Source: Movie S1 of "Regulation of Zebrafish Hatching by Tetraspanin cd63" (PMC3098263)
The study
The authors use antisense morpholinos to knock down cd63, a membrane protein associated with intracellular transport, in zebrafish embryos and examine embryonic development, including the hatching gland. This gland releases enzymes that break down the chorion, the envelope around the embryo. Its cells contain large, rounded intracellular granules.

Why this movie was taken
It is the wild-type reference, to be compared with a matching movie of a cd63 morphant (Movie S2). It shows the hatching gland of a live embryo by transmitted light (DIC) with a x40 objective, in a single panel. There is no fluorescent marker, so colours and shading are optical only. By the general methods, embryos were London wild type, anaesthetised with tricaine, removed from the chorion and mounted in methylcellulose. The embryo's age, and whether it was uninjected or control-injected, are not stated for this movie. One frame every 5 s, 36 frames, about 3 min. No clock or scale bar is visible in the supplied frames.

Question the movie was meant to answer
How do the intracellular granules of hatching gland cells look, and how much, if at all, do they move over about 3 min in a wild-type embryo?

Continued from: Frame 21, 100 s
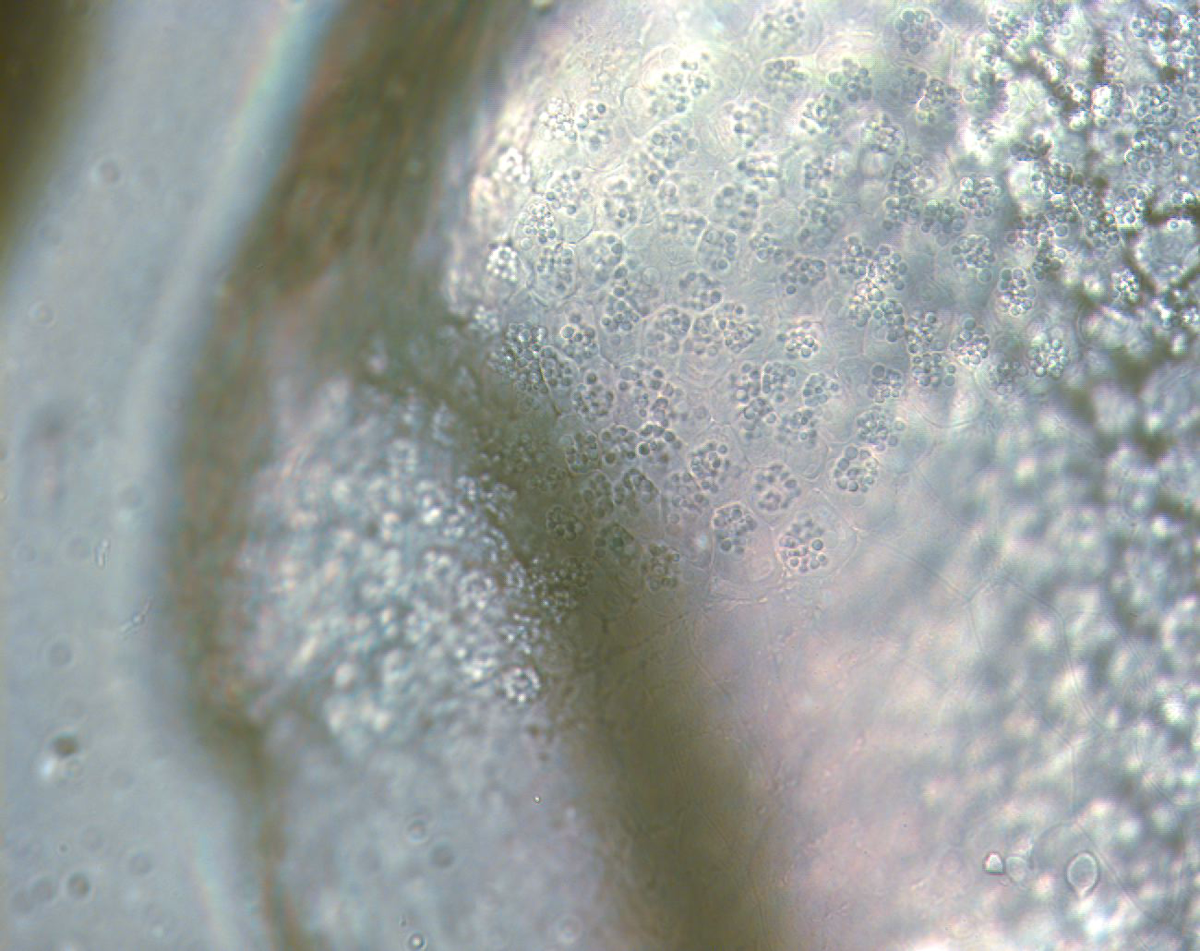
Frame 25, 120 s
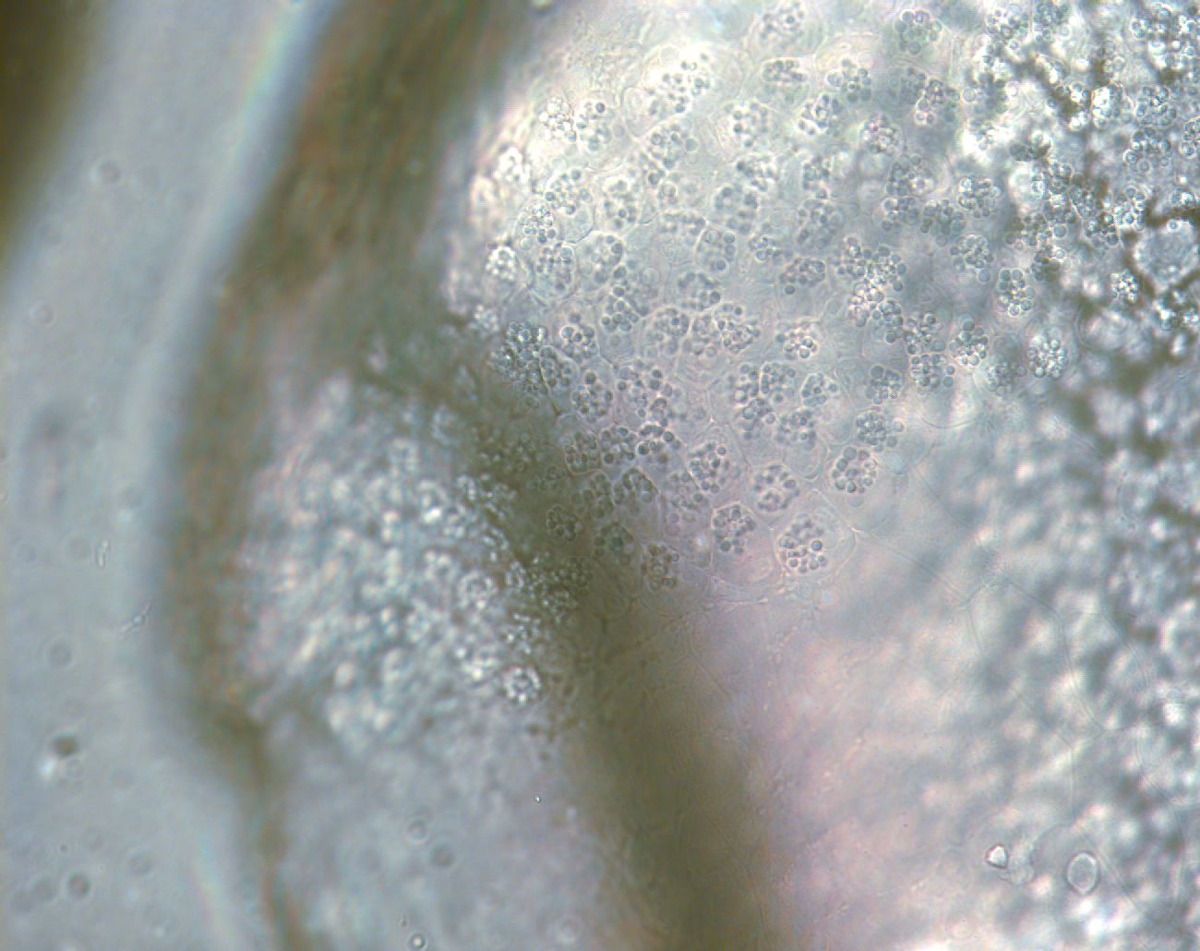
The gland cells still keep their granules in storage, and after two minutes each cluster remains in its own cell. In the large, clearly outlined lower cell, the prominent marginal granule stays beside the same neighbours and does not enter the open cytoplasm around it. Clusters nearer the yolk also keep their layout, and over these 20 s most granules hold their places to within about 5% of a granule diameter. Since the start, the lower cell and its granules have drifted together by about half a granule diameter, so the granules are carried with the cell rather than moving through it. This further supports restraint, by packing or cytoskeleton, over free diffusion or sustained transport. I see no fusion, discharge or emptied cell.

Over the yolk, the faint cell spreads: a broad, feathery lobe now extends from its far side, so the cell is clearly longer than at 100 s and has an uneven outline. The small bright body, now a pointed wedge, advances by about 0.4 of its width alongside that lobe. Extension of a lobe with displacement of the attached body is what a crawling cell carrying or pushing a passenger would produce, though flow is not excluded. The larger body shortens its taper back toward an oval without going anywhere.

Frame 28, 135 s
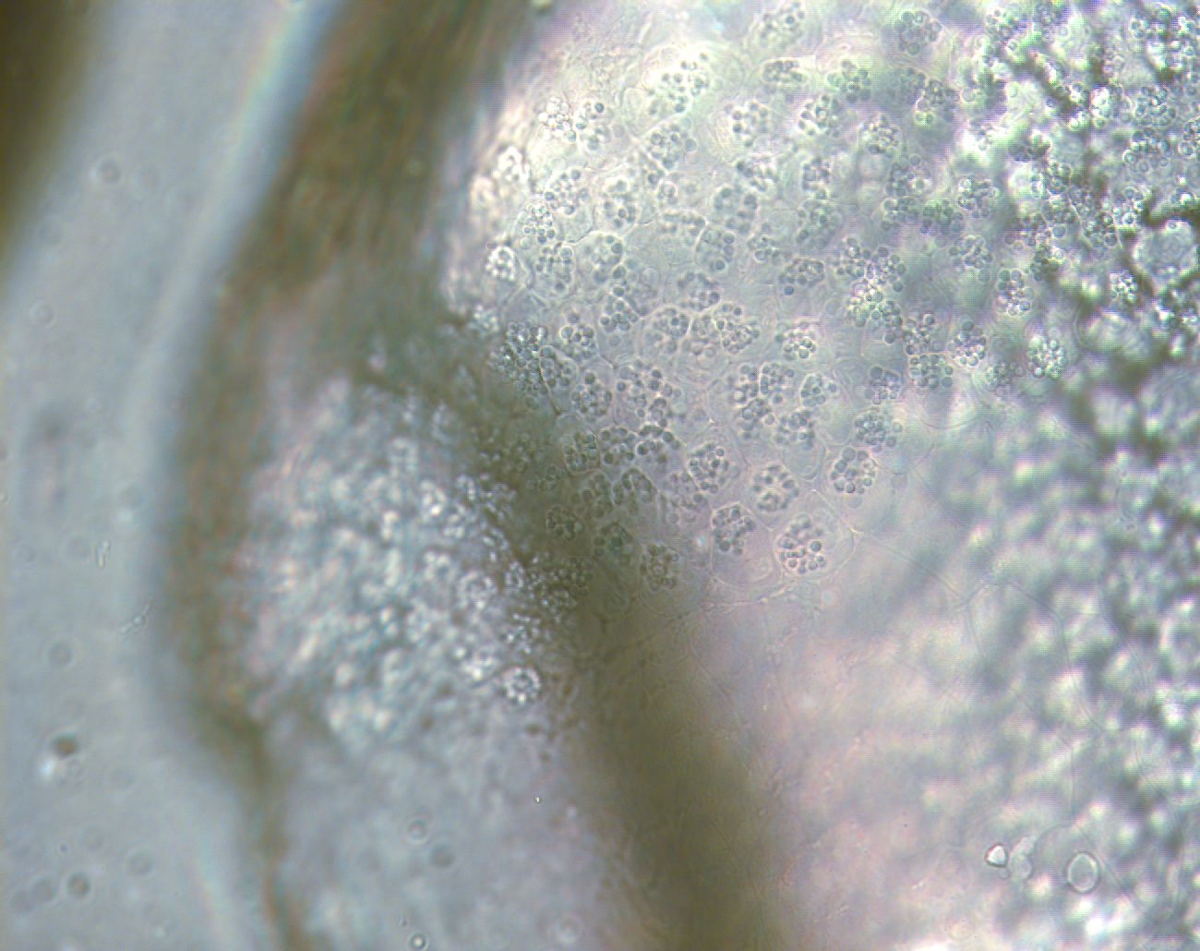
The gland cells still hold their granules in store, and over these 15 s the clusters gain no visible net movement within their cells. In the large, clearly outlined lower cell, the prominent marginal granule stays beside the same neighbours. The neighbouring cluster and those nearer the yolk also keep their layout, with differences between granules at the limit of what the images can resolve. I see no fusion, release or emptied cell. A faint tint across gland and yolk alike has come and gone before, near 30, 60 and 90 s, so it is an imaging effect rather than a change in granule cargo. Restraint by packing or the cytoskeleton therefore still fits, but the movie cannot choose between them.

Over the yolk, the faint cell reorganises its lobe: the broad, ragged extension has become a narrower, better-defined lobe on a rounded cell body. The small bright body pauses as a pointed wedge, and the larger one becomes a blunter oval. The lobe's changing outline beside a crisp, nearly still neighbour supports active remodelling by the faint cell, while its identity remains unknown.

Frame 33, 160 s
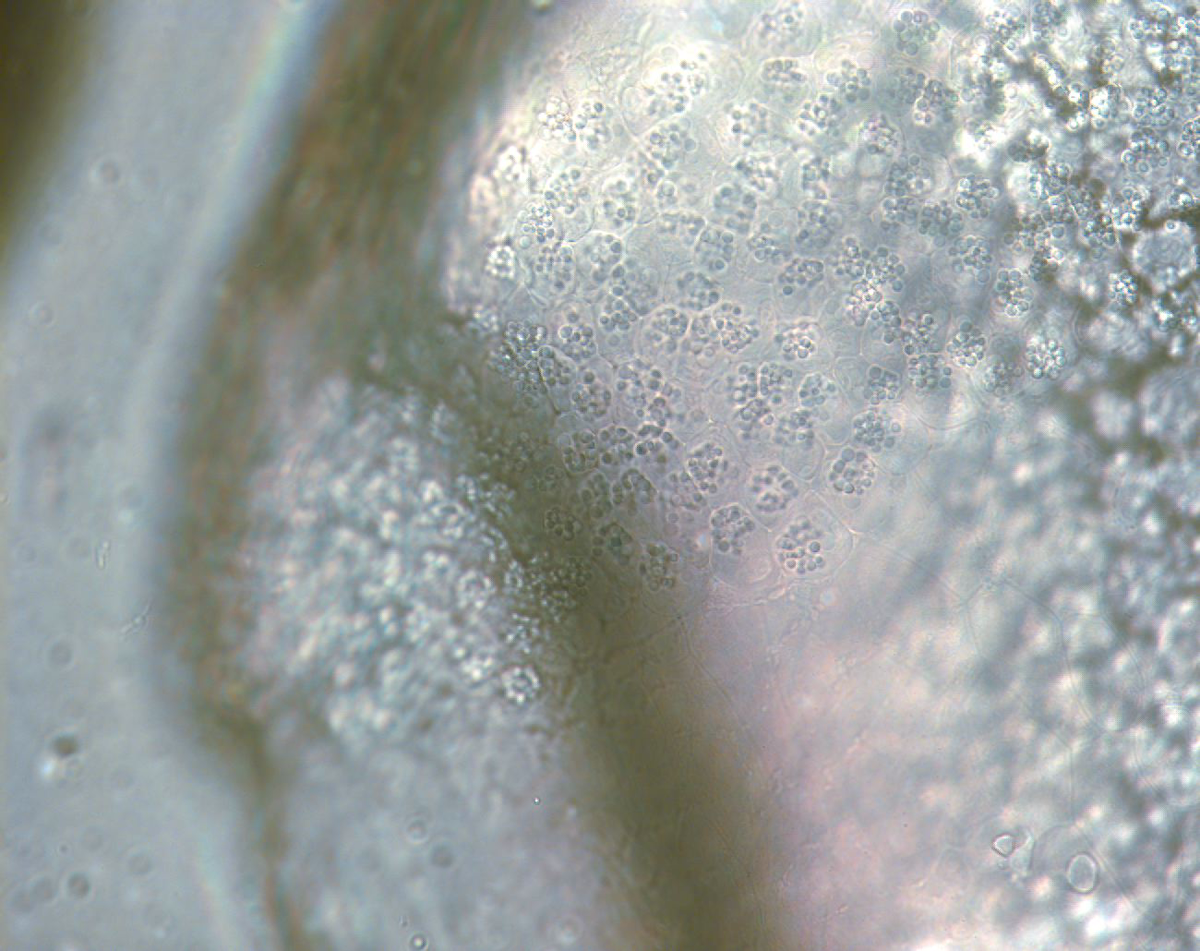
The gland cells remain in storage, and after more than two and a half minutes their granules still show no net travel within their cells. In the large, clearly outlined lower cell, the prominent granule keeps its neighbours and the clear cytoplasm around the cluster stays empty. Clusters over the yolk margin can still be matched one for one. Any remaining differences between granules are no larger than slight focus changes or gentle deformation of the tissue could produce. I see no fusion, release or emptied cell, so restraint by packing or the cytoskeleton remains the best reading.

Over the yolk, the small bright body resumes its advance after the pause, moving roughly 0.6 of its own width and losing its wedge shape. The faint cell it touches stretches into a tapered spindle whose narrow, bright tip reaches past the small body, while its rear margin becomes ragged. The larger body briefly puts out a fine point at its side, near 150 s, but barely moves, so drift of the whole embryo does not explain the others. A motile cell extending a leading process and shifting its passenger is now the more plausible reading, but flow or passive nudging cannot be excluded.

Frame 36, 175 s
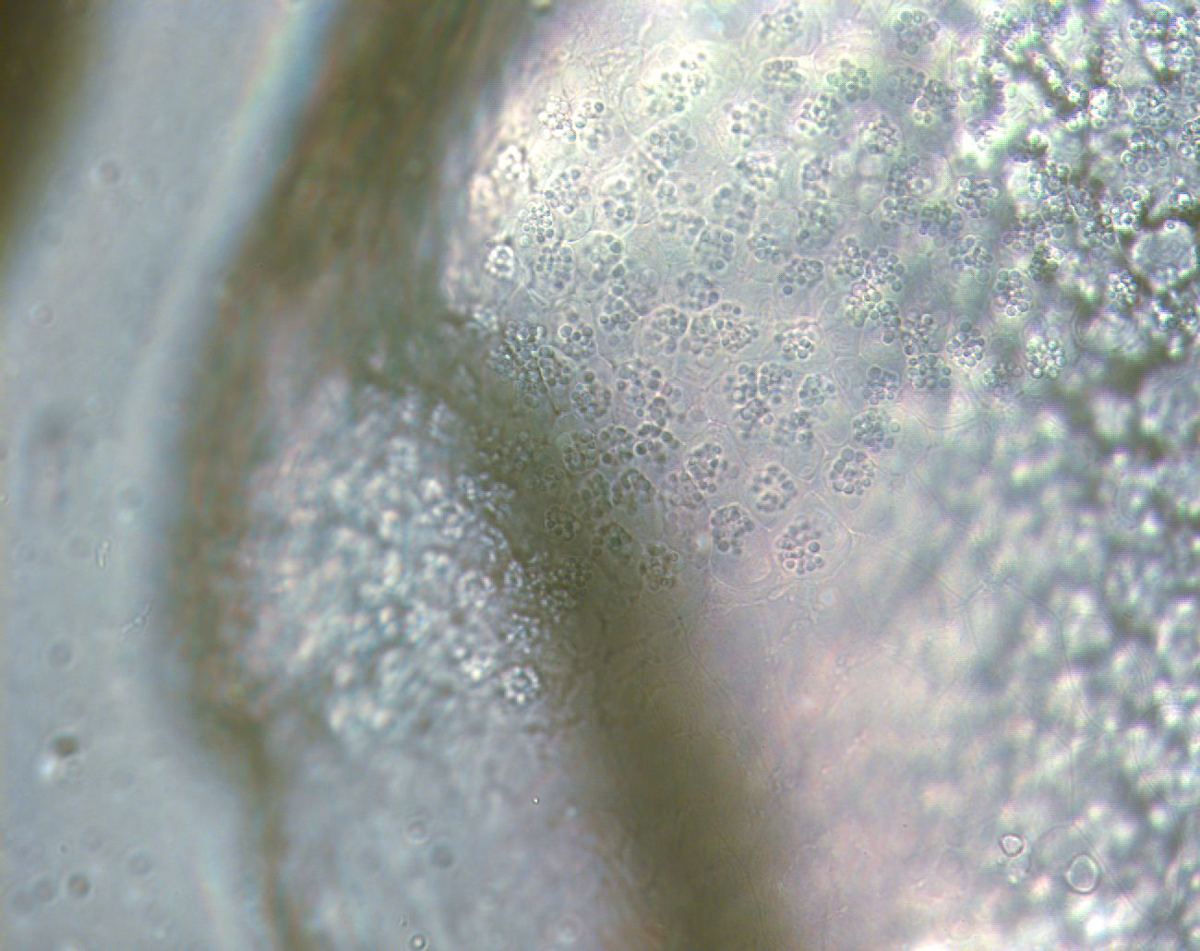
The gland cells end the movie as they began it, loaded and not secreting. The prominent granule in the large, clearly outlined lower cell keeps its neighbours, and the clusters by the yolk can still be matched one for one, with no fusion or emptied cell. The tint across the whole field late in this interval is the same recurring imaging effect, not altered cargo. Over about 3 min, then, these wild-type granules stay in compact clusters, and most end within about a tenth of a granule diameter of their starting place in the cluster, while cell and cluster together drift by nearly one granule diameter. Restraint by packing or the cytoskeleton is probable but untested, and slower transport would need a longer movie. This is the baseline for the morphant.

Over the yolk, the faint cell pulls in its narrow tip and becomes compact and mottled, hard to see beneath the small bright body. That body becomes more rounded and moves about a third of its width toward the larger body, which stays put. The repeated extension and retraction of the faint cell over the movie make it probably an active, motile cell; whether the small body moves by itself or is carried remains open.

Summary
Hatching gland cells store chorion-digesting proteases, chiefly He1 [PMC5412296], in large granules until triggered to release them. Throughout this movie (0–175 s) the cells stay loaded. Their clusters of round granules can be matched cell for cell, and I see no fusion, discharge or emptied cell. Relative to their own cluster, most granules end within about a tenth of a granule diameter of where they began. The prominent marginal granule in the large, clearly outlined lower cell keeps its neighbours to 175 s. The cell outline and cluster together drift slowly by nearly a granule diameter. The recurring change in tint is optical.

Over the yolk, a faint cell repeatedly extends and retracts feathery processes and lobes. The small bright body touching it advances by roughly two of its own widths, with a pause near 120–135 s, while a larger body nearby changes shape but moves little.

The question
The movie answers this well for appearance and for movement on the scale of a granule. Granules are round, refractile and compactly clustered, vary about twofold in width, and often have granule-free cytoplasm around the cluster (0, 50 and 175 s). Movement is very small: after allowing for shared drift, clusters keep their layout throughout, with no directed run seen. In the matching morphant movie, granules compared in the same way over the same time shift about three times farther at the median, and the most mobile tenth about five times farther, so such motion would have been detected here. That is one embryo each, and neither movie shows why granules are held. Sampling every 5 s misses rapid jostling, and there is no scale bar.

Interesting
1. The small bright body moves in the direction in which the faint cell's feathery process points at 0 s. The faint cell itself advances mostly before about 80 s, then keeps sending out lobes (120–135 s) and a tapered tip (150–160 s). It could be an early macrophage or another myeloid cell carrying or handling a second cell, or the small body could be crawling itself or be moved by flow. I am sure of the displacement and fairly sure that the shape changes are active, but unsure of identity. Macrophage and neutrophil reporters (mpeg1, mpo), faster imaging and actin inhibition would test it.

2. In several in-focus clusters, granules form rosettes that persist for 3 min, with clear cytoplasm beyond. They may be held by a cytoskeletal scaffold or each other, or grouped near a release site. I am confident of the clustering, unsure of its cause. Actin and microtubule reporters, depolymerising drugs and optical sections would help.

3. Gland cells and granules drift together, by about 0.6–0.9 of a granule diameter in the gland and less on the head side, while particles in the mounting medium barely move. The tissue may be slowly deforming, or the embryo settling in methylcellulose. The drift is clear, its cause is not. Membrane-labelled, volumetric imaging in firmer mounting would separate these.

